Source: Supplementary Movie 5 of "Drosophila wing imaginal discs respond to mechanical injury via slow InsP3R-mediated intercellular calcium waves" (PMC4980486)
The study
The authors film calcium signalling in Drosophila larval wing imaginal discs, both dissected and cultured (ex vivo) and inside the larva, and use gene knockdown to test which components the calcium activity depends on.

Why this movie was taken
It is part of the ex vivo knockdown tests. A dissected wing disc, held apical side down under a culture insert in WM1 medium, expresses the calcium sensor GCaMP6s (greyscale, brighter when calcium rises) under the wing pouch driver nubbin-Gal4, together with RNAi against SERCA, the pump that fills the endoplasmic reticulum calcium stores. The figure legend gives RNAi line BL 25928; a second line, BL 44581, was also used, and the movie caption does not say which is shown. Single panel, spinning-disc confocal with 25x objective; per the methods, z-stacks are shown as maximum intensity projections. One stack every 10 s; printed clock 0 to 1790 s (about 30 min). Scale bar 100 µm.

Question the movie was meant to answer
What does calcium do over time, within and between cells of the cultured disc, when SERCA is knocked down?

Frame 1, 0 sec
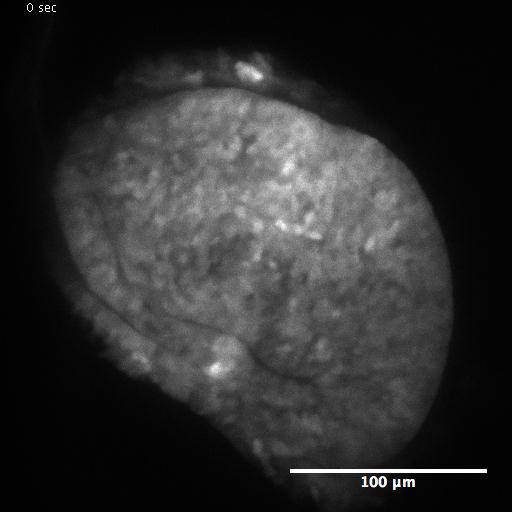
The wing pouch is a folded epithelial sheet of tall, tightly packed columnar cells that will form the adult wing blade. Its cells normally keep cytosolic calcium low while SERCA loads the endoplasmic reticulum. When IP3 receptors open, that store empties into the cytosol, and in cultured wing discs with working stores, gap junctions can pass the signal on, so calcium spreads from cell to cell as waves. Here nubbin-Gal4 drives both GCaMP6s and SERCA RNAi in the pouch, so the reporting cells are the ones losing the pump. If signalling depends on refilled stores, spikes and waves should weaken or fail. Cells with leaky, poorly cleared calcium might instead stay raised.

At this moment most pouch cells share a moderate, mottled signal, with no bright front or large active domain. Scattered single cells or small clusters are much brighter, including a short row near the pouch centre and a few near the folds and margins. These may have raised calcium, or may simply hold more sensor or be damaged; one time point cannot separate these. Nor can it show whether resting calcium is abnormal, because broad differences in brightness also follow sensor expression and tissue thickness. The test is whether any of these cells change, and whether their neighbours follow.

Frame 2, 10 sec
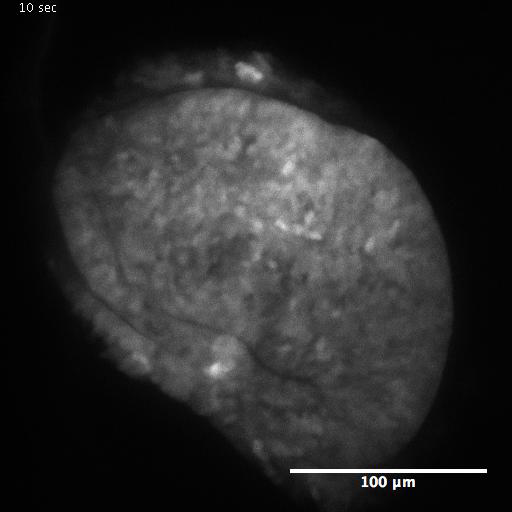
The pouch cells stay quiet over these 10 seconds: no cell visibly starts or ends a spike, and no neighbours are recruited. The short row near the pouch centre and the other bright cells keep their positions and their contrast with the cells around them. Their signal is therefore steady relative to the sheet, which fits lastingly raised calcium, extra sensor or damage better than a brief release caught in passing, although a transient lasting tens of seconds could still look flat over one interval.

GCaMP6s dims across the whole pouch at once, by about 10%. Bright and dim cells lose nearly the same fraction, so a shared cause such as early bleaching or light-induced sensor change is more likely than each cell clearing its own calcium, although a sheet-wide fall in calcium after handling is not excluded. The quiet is what depleted stores would predict, but discs with working stores also rest between events, so 10 seconds says little about the knockdown.

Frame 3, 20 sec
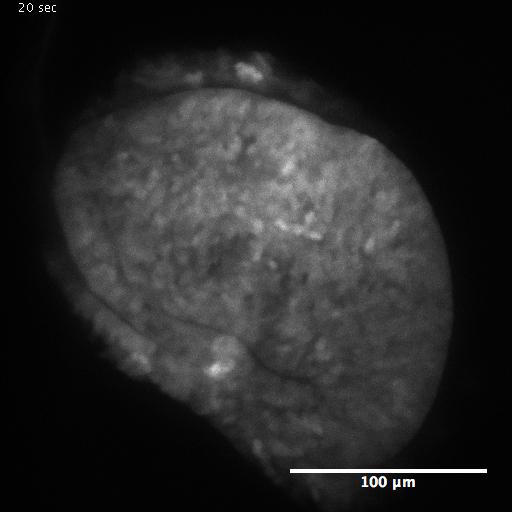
The pouch cells remain quiet: none starts or ends a clear calcium spike, and no front spreads between neighbours. The short row near the pouch centre, the cell just beside it and the bright cells at the folds all stay lit in the same places. GCaMP6s releases calcium within a few seconds, so a brief release should have begun to fade relative to its neighbours by now. Twenty seconds of near-constant contrast therefore leans further toward lastingly raised calcium, extra sensor or damage in these cells, though a slow transient is still possible. If their calcium is high, it is not visibly setting off the cells they touch.

GCaMP6s dims again across the pouch, now about 16% below the start, with the drop in this interval smaller than in the first. A shared, slowing loss fits bleaching or light-induced sensor change better than cell-by-cell calcium clearance, but a common calcium fall remains possible. The stretch is still too short to attribute the silence to SERCA loss.

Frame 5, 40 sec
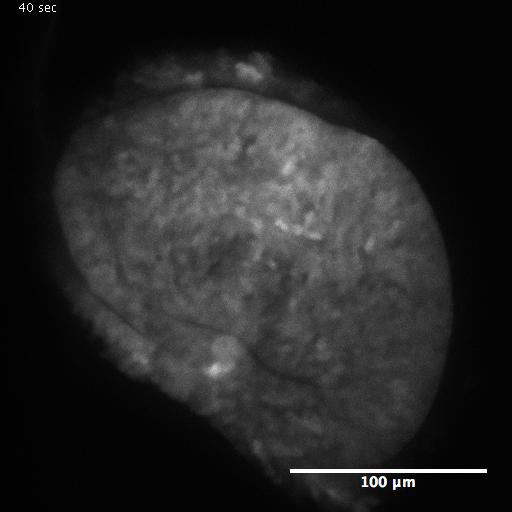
The first calcium rise appears at the disc's narrow tail, far from the pouch centre, while the pouch itself stays silent. Two adjoining patches there start at 30 s and are clear by 40 s. The stronger is about 4 by 9 µm, probably a few cells, and reaches almost twice its earlier signal. Some cells expressing the knockdown driver can therefore still raise calcium, from residual stores or by entry across the membrane, or because tissue near the cut end is injured. Whether the two patches share a signal or fire separately cannot be told at 10-second steps.

In the pouch no spike or front appears. The short row near the centre and the brightest cells at the folds stay lit, and the cells touching them do not brighten in turn, which again fits a standing difference in calcium, sensor level or cell health better than a store release. The smaller bright spots beside and below the row lose signal, but little more than the sheet, now about 20% below its start, so their fading is not good evidence of slow calcium clearance. The silent pouch is consistent with poorly filled stores but does not yet show it.

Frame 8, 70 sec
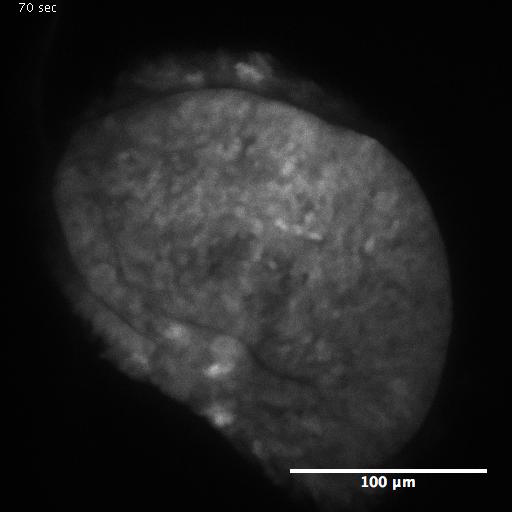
Local calcium rises now appear at more sites near the folds and margins, but they stay local. The tail patch is already fading at 60 s, while another spot roughly 10 µm from it peaks at 60 s, about 20 s later, so limited passage between nearby cells is possible there. A spot at the tissue margin lights up by 50 s, broadens by 60 s and is still bright at 70 s. Another, beside the fold bordering the pouch, appears at 60 s and strengthens by 70 s. These last two are each roughly 10 µm across, so one or a few cells, and lie about 50 µm apart with no front crossing the tissue between them, which suggests separate events rather than a wave.

Some cells can therefore still raise calcium. Residual SERCA may leave enough in the stores for release, perhaps more easily here if nubbin-Gal4, and so the knockdown, is weaker toward the pouch edge. Entry through the plasma membrane, or damage at the margin, could do the same. The margin spot's broadening may be limited passage to neighbours or calcium filling a single cell. The central row remains steady relative to the sheet and the pouch proper shows no clear spike.

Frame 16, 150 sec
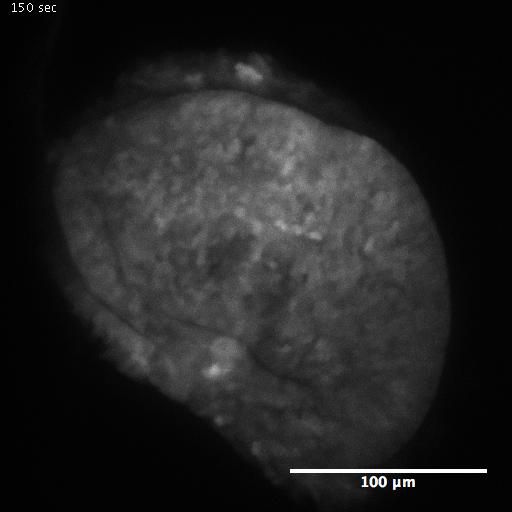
The two cells or small groups that had raised their calcium now bring it back down, so these were transients rather than lasting overload. The spot beside the fold is still bright at 80 s, faint by 100 s and indistinguishable from its surroundings by 110 s. The margin spot is already shrinking at 80 s and is down to a small residual point by about 110 s. Each rise and fall therefore takes roughly 40 to 70 s. Recovery makes lethal damage at these sites less likely, and these cells can still clear calcium, probably by plasma-membrane pumps and exchangers, by residual SERCA, or by both.

Activity continues elsewhere. The tail spot that peaked at 60 s fires again at 100 to 120 s, so its cells regain releasable or enterable calcium within about 40 s. From 140 s a patch of dim tissue just outside the pouch rim, about 9 by 16 µm, lights up and is still bright at 150 s. None of these events becomes a front across the pouch, and no clear spike is seen in its interior. The bright cell at the fold and the central row stay lit throughout, unlike the transients.

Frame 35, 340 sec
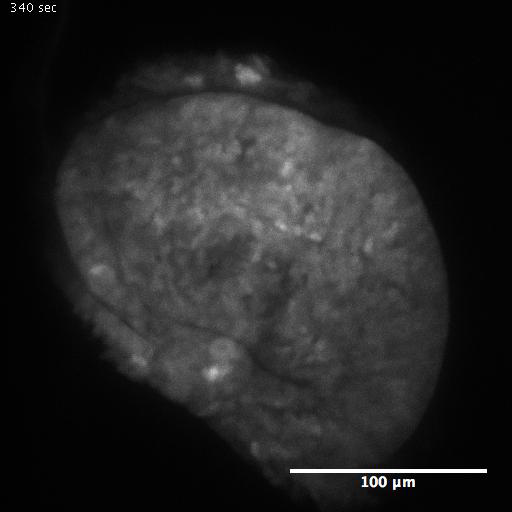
The disc keeps to rare, local calcium rises near its edges, and no wave crosses its columnar cells. The patch outside the pouch rim is back at background by 200 s. A group about 7 by 13 µm, just inside the pouch margin, fires at 220 to 240 s. The bright patch beyond the fold at the far margin flares at 220 to 250 s, recovers by about 270 s, then flares again more weakly from 320 to 340 s. At least one bright fold cell can thus raise, clear and raise calcium again within about 100 s, so extra sensor or damage alone does not explain it, and its source of calcium was not used up by one event. By 340 s another site lights up near the pouch margin, just inside the outer fold, and its neighbours have not followed. Limited store release or calcium entry could drive each event.

The shared dimming bottoms out near 220 s, about 30% below the start, and GCaMP6s then rises by roughly 10% over most of the disc. Permanent bleaching cannot explain this recovery. A slow, common calcium change, sensor recovery or a focus change could, and no travelling front is seen in it. Nearly six minutes without a wave is consistent with impaired intercellular signalling, but this disc alone cannot establish that SERCA loss is the cause.

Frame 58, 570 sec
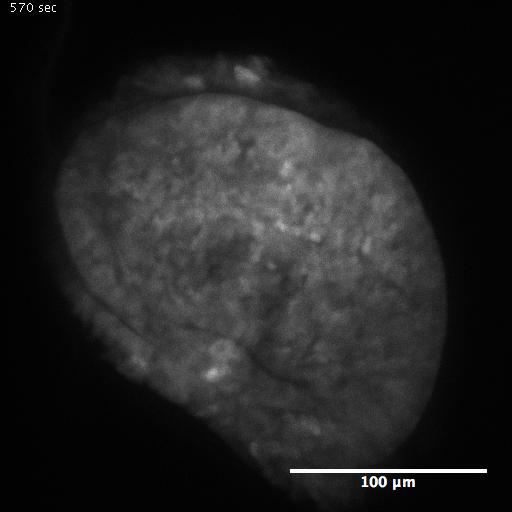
The edges of the disc keep producing isolated calcium transients while the columnar interior stays quiet. The cell or small group that had lit up by 340 s, just inside the outer fold, is back at background by 380 s. In the strip of tissue outside that fold a group about 8 by 13 µm fires at 450 to 480 s, more than doubling its signal. The tail brightens again at about 510 to 540 s over a diffuse area, and a patch about 7 by 10 µm beyond the pouch near the far margin fires at 540 to 560 s. Each probably involves a few cells, so very limited passage to neighbours or simultaneous activation are both possible, but nothing crosses a fold into the pouch. The quick recoveries show that these cells still clear calcium, by residual SERCA or plasma-membrane transport.

GCaMP6s sags by about 5% across the disc after 360 s without any front. The central row stays lit without recruiting its neighbours. Nearly ten minutes without a visible wave, with activity mostly at the edges, fits weaker knockdown there and poorly filled stores inside, though local differences in stimulation could give the same pattern.

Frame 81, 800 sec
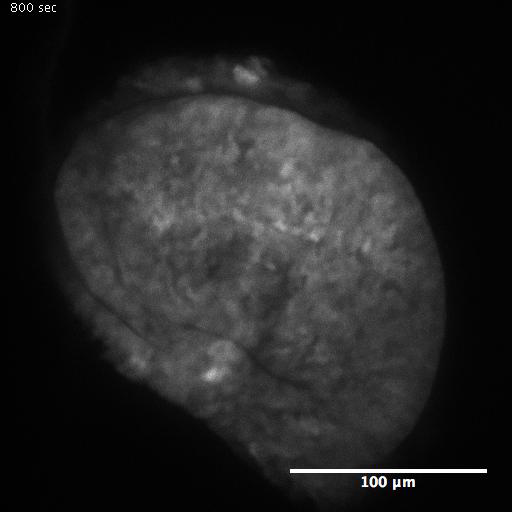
The disc stays free of waves but is not silent: a few small, brief calcium transients continue. At 650 to 660 s a group about 7 µm across, inside the pouch near its periphery, gains about 40% and recovers by about 670 s, so the knockdown does not abolish calcium rises within the pouch sheet. A margin group fires at 660 to 680 s. The dim tissue outside the pouch rim brightens at 720 to 740 s, and at 730 to 760 s an elongated group about 6 by 16 µm, near the broad lower pouch edge, does the same. All return to background within about 20 to 50 s without recruiting the sheet, which fits small releases from partly filled stores or brief calcium entry, cleared by membrane transport or residual SERCA.

One slower change also occurs. A small cluster of cells on the opposite side of the darker central patch from the bright row gains signal gradually and holds it at 800 s without recruiting its neighbours. A sustained rise would fit slow calcium entry or poor clearance when SERCA is low, but nearby cell texture also changes, so a small depth change is at least as likely. The central row stays lit. More than thirteen minutes without a visible wave fits poorly filled stores, but these frames alone do not show the cause.

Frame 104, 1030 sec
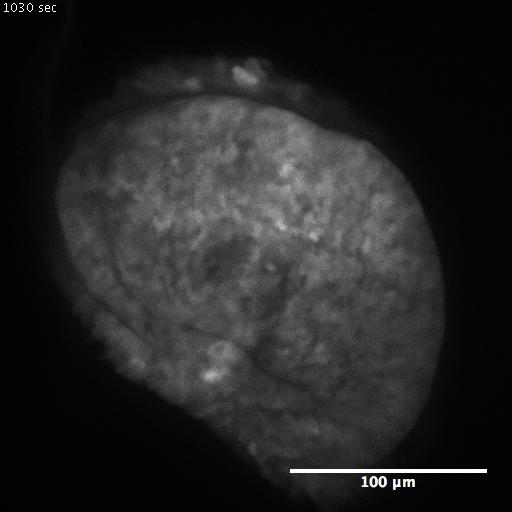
The pouch interior is quiet in this interval, but tissue around it keeps firing locally. A patch in the tissue beyond the pouch at the far margin, about 8 by 12 µm, more than doubles its signal at 920 to 930 s and recovers by about 970 s. In the strip outside the outer fold a group about 12 µm across rises at 930 to 970 s and then recovers. The two sites lie on different sides of the disc with no front between them, so they are probably independent. After fifteen minutes in culture, edge cells still have calcium to release or admit and can still clear it, which argues against stores there running down completely or a mounting stimulus wearing off entirely.

The small pouch cluster that seemed to hold raised calcium now blends back toward its neighbours as the texture around it also shifts and the dark central patch becomes more distinct. Its earlier gain was therefore probably a depth effect. The central row stays lit without recruiting neighbours. GCaMP6s across the disc drifts up by a few percent, too slowly and evenly to be a wave. It could be slow calcium gain, sensor recovery or a small change in tissue height.

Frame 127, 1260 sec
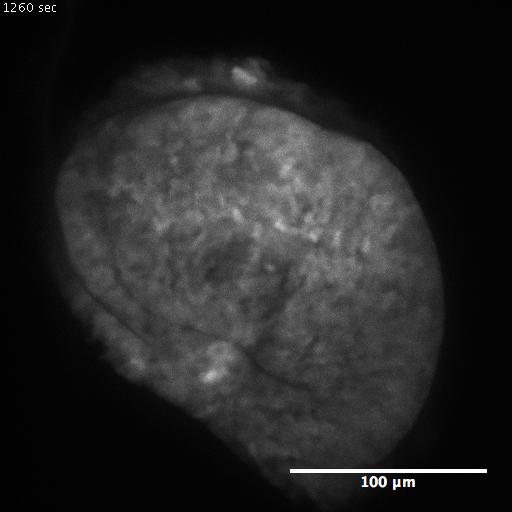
Strong calcium transients occur at the edges and at the pouch periphery, still without recruiting the sheet. At 1050 s an elongated patch about 25 µm long, in the tissue beyond the pouch, triples its signal and fades by about 1100 s, so probably several cells fire together or one extended cell does. Just inside the pouch periphery on the opposite side, a patch about 13 µm across, probably one or a few cells, doubles its signal between 1060 and 1080 s and is back at background by 1110 s. At 1150 to 1180 s the strip outside the outer fold fires again, at the site that fired at 930 to 970 s. That site has therefore recovered its ability to raise calcium within about 200 s, through refilling by residual SERCA or through repeated entry across the plasma membrane.

Separately, a small spot in line with the central row brightens gradually from about 1140 s and stays lit to 1260 s. Slow calcium accumulation is possible, but the row and nearby texture also sharpen, so a depth shift is at least as likely. With no wave in 21 minutes, the persistent defect appears to be in recruiting neighbours, more than in raising calcium at all.

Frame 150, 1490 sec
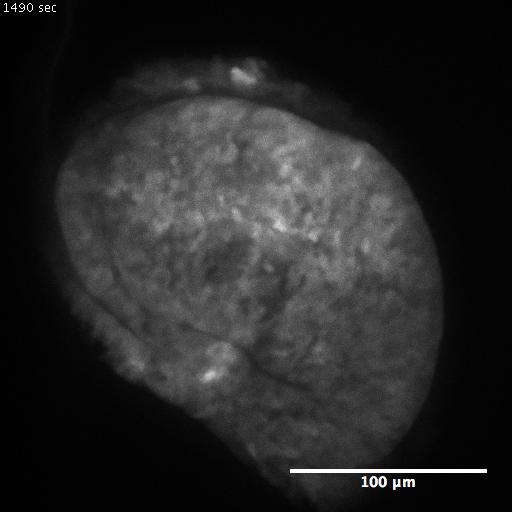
A few cells keep raising calcium locally, now also inside the pouch, and the sheet still does not follow. A small margin spot brightens by about 30% at 1340 s and fades by about 1360 s. At 1370 s a diffuse group about 9 by 12 µm, just inside the pouch edge, gains about 45% and recovers by about 1400 s. At 1410 to 1440 s an elongated patch up to about 20 µm long, outside the pouch near the tissue that fired at 540 s, more than doubles its signal and recovers. By 1490 s a slender spot about 4 by 8 µm, probably one columnar cell seen obliquely or two neighbours, lights up inside the pouch near its outer edge, and the cells around it have not followed. Repeated short events fit small releases or entry that end before they trigger neighbours.

In the central row, one end cell gains signal slowly from about 1410 s. This could be gradual calcium entry that is poorly cleared, but a depth shift remains possible. I had called this row steady, which now holds less firmly for that cell. Nearly 25 minutes without a wave fits releasable calcium too scarce to propagate, though this disc alone cannot show that.

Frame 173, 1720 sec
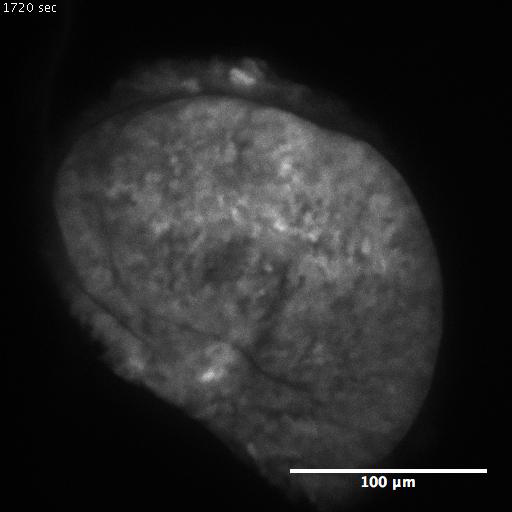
Calcium spikes now also occur in the middle of the pouch, and the sheet still does not propagate them. A compact group about 7 by 10 µm, between the central row and the brighter patch above it, is at background at 1590 s, bright at 1600 s, strongest at 1610 s and gone by 1630 s, with no ring of neighbours left raised. At 1650 s another group, about 6 by 12 µm and lying across the dark furrow, gains nearly 60% after a weaker rise at 1630 s and recovers by 1670 s. My idea that activity stays at the edges because knockdown is weaker there is therefore weakened: interior cells can also raise calcium and clear it within tens of seconds, through residual stores or membrane entry, and membrane pumps or remaining SERCA.

The slender spot lit at 1490 s is back at background by 1530 s, so it was a transient. At 1580 to 1600 s a margin spot near the tail fires and recovers. A patch beside the dark furrow brightens slowly toward 1720 s, but nearby texture sharpens too, so a depth shift may explain it. Nearly 29 minutes of isolated events without a wave fits release too small to recruit neighbours, though weak gap-junction coupling or low stimulation could also block spread.

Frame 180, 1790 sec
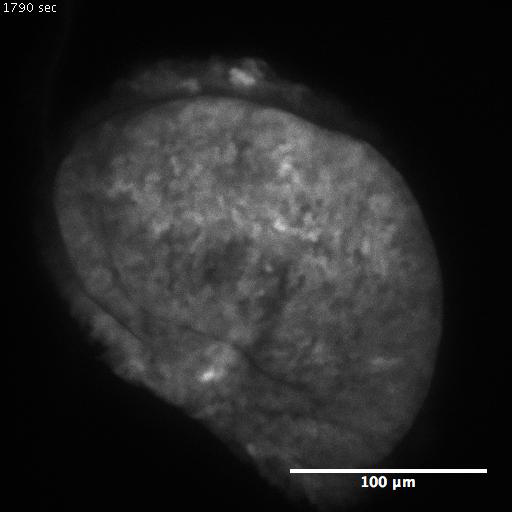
Two local calcium rises begin as the recording ends, again without recruiting the sheet. An elongated group about 15 µm long, probably a few columnar cells or cells seen obliquely, lights up about 25 to 30 µm inside the pouch's outer edge. A margin spot near the tail lights up at the same moment, at the site that fired at 1580 s, so its cells can fire again after about 200 s. Neither is evident at 1780 s but both are clear at 1790 s, so the rise takes about 10 s or less. They lie about 70 µm apart with no raised tissue between them. The movie stops too soon to show whether they recover or spread. The group across the dark furrow also gives a weaker, brief rise at 1740 s.

The patch beside the dark furrow loses its extra signal gradually while nearby texture shifts, which favours a depth change over slow calcium entry. The central row stays lit.

Over 30 minutes, these SERCA-RNAi cells show sparse, mostly reversible calcium rises and no visible wave. GCaMP6s has regained part of its early loss but stays below its starting level, so no runaway calcium overload is evident. That fits stores too poorly filled to sustain cell-to-cell propagation, with residual SERCA or membrane entry probably supplying the isolated events. From this disc alone, weak stimulation or weak gap-junction coupling remains possible.

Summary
In wing disc cells, SERCA loads the endoplasmic reticulum with calcium. IP3 receptors can release this store, and in discs with working stores gap junctions can carry the signal between cells as waves. Here the nubbin-Gal4 pouch cells express both GCaMP6s and SERCA RNAi.

The first local rise appeared at the disc's tail at 30 s. About 30 followed over 30 minutes, with no quiet spell longer than about three minutes. Most lay near the folds, margins and tissue beyond the pouch. A minority lay within the pouch outline, for example at 650, 1070, 1370, 1490, 1610, 1650 and 1790 s. Most covered about 5 to 15 µm, the longest about 25 µm, and those followed to their end recovered within about 20 to 80 s. Several sites fired more than once. None recruited the sheet; only the tail hinted at short-range spread. A short central row stayed bright throughout. Overall GCaMP6s fell by about 30% in the first 220 s, then regained part of this, ending about 17% below its start, so there is no sign of runaway calcium overload, though a slow calcium change cannot be excluded.

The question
Largely answered for what the cells do, partly for why. With SERCA knocked down, calcium within cells is mostly steady, broken by about 30 brief local rises. Between cells, no wave appears: the rises at 50 to 110 s, 340 to 380 s, 1050 to 1110 s and 1600 to 1630 s end without a spreading front. The frames at 570 and 1260 s show the quiet pouch, 40 s the tail event and 1790 s two late rises.

The paper's other ex vivo movies give a comparison. In the disc of Supplementary Movie 1, waves sweep the pouch about every 12 minutes and about half the tissue is raised at a given time, against about 2% here. InsP3R knockdown (Movie 4) also leaves sparse local patches, about 1%. Innexin2 knockdown (Movie 6) stops waves but leaves many cells flickering singly, about 20% at a time. The sparse activity here resembles loss of store release more than loss of coupling. In other wing discs, blocking SERCA with thapsigargin also stopped calcium oscillations (PMC5317010). Each condition is one disc, and knockdown was not measured, so the cause is supported but not proven. Fast or weak spikes could be missed.

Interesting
1. Some cells still raise and clear calcium, and some do so again: the far-margin patch at 240 and 330 s, the strip outside the fold at 950 and 1160 s, and a spot near the tail at 1580 and 1790 s. Residual SERCA could refill stores, or calcium could enter from outside. In other cultured wing discs, local spikes persisted when IP3 receptors and store-operated entry were blocked with 2-APB (PMC5317010), so these events may not need that route. I am confident of the transients and unsure of their source. Removing external calcium, or applying thapsigargin to block residual SERCA, would help separate these.

2. The central row stays bright without activating its neighbours. It could hold raised calcium, extra sensor or unhealthy cells, or mark a distinct cell type. SERCA depletion does raise apoptosis in wing discs (PMC5317010). Its persistence is clear; its cause is not. A calcium-insensitive co-expressed fluorophore, a death marker and Wingless staining for the dorsal-ventral boundary would test these.

3. The pouch outline draws in by about 5 to 6 µm on one side, mostly by 570 s, while the opposite edge hardly moves. Tissue contraction or relaxation after dissection is possible, and SERCA depletion raised active myosin in other wing discs (PMC5317010), but settling or tilt under the insert is equally plausible. Membrane-labelled z-stacks of control and knockdown discs would show whether the cells change shape.

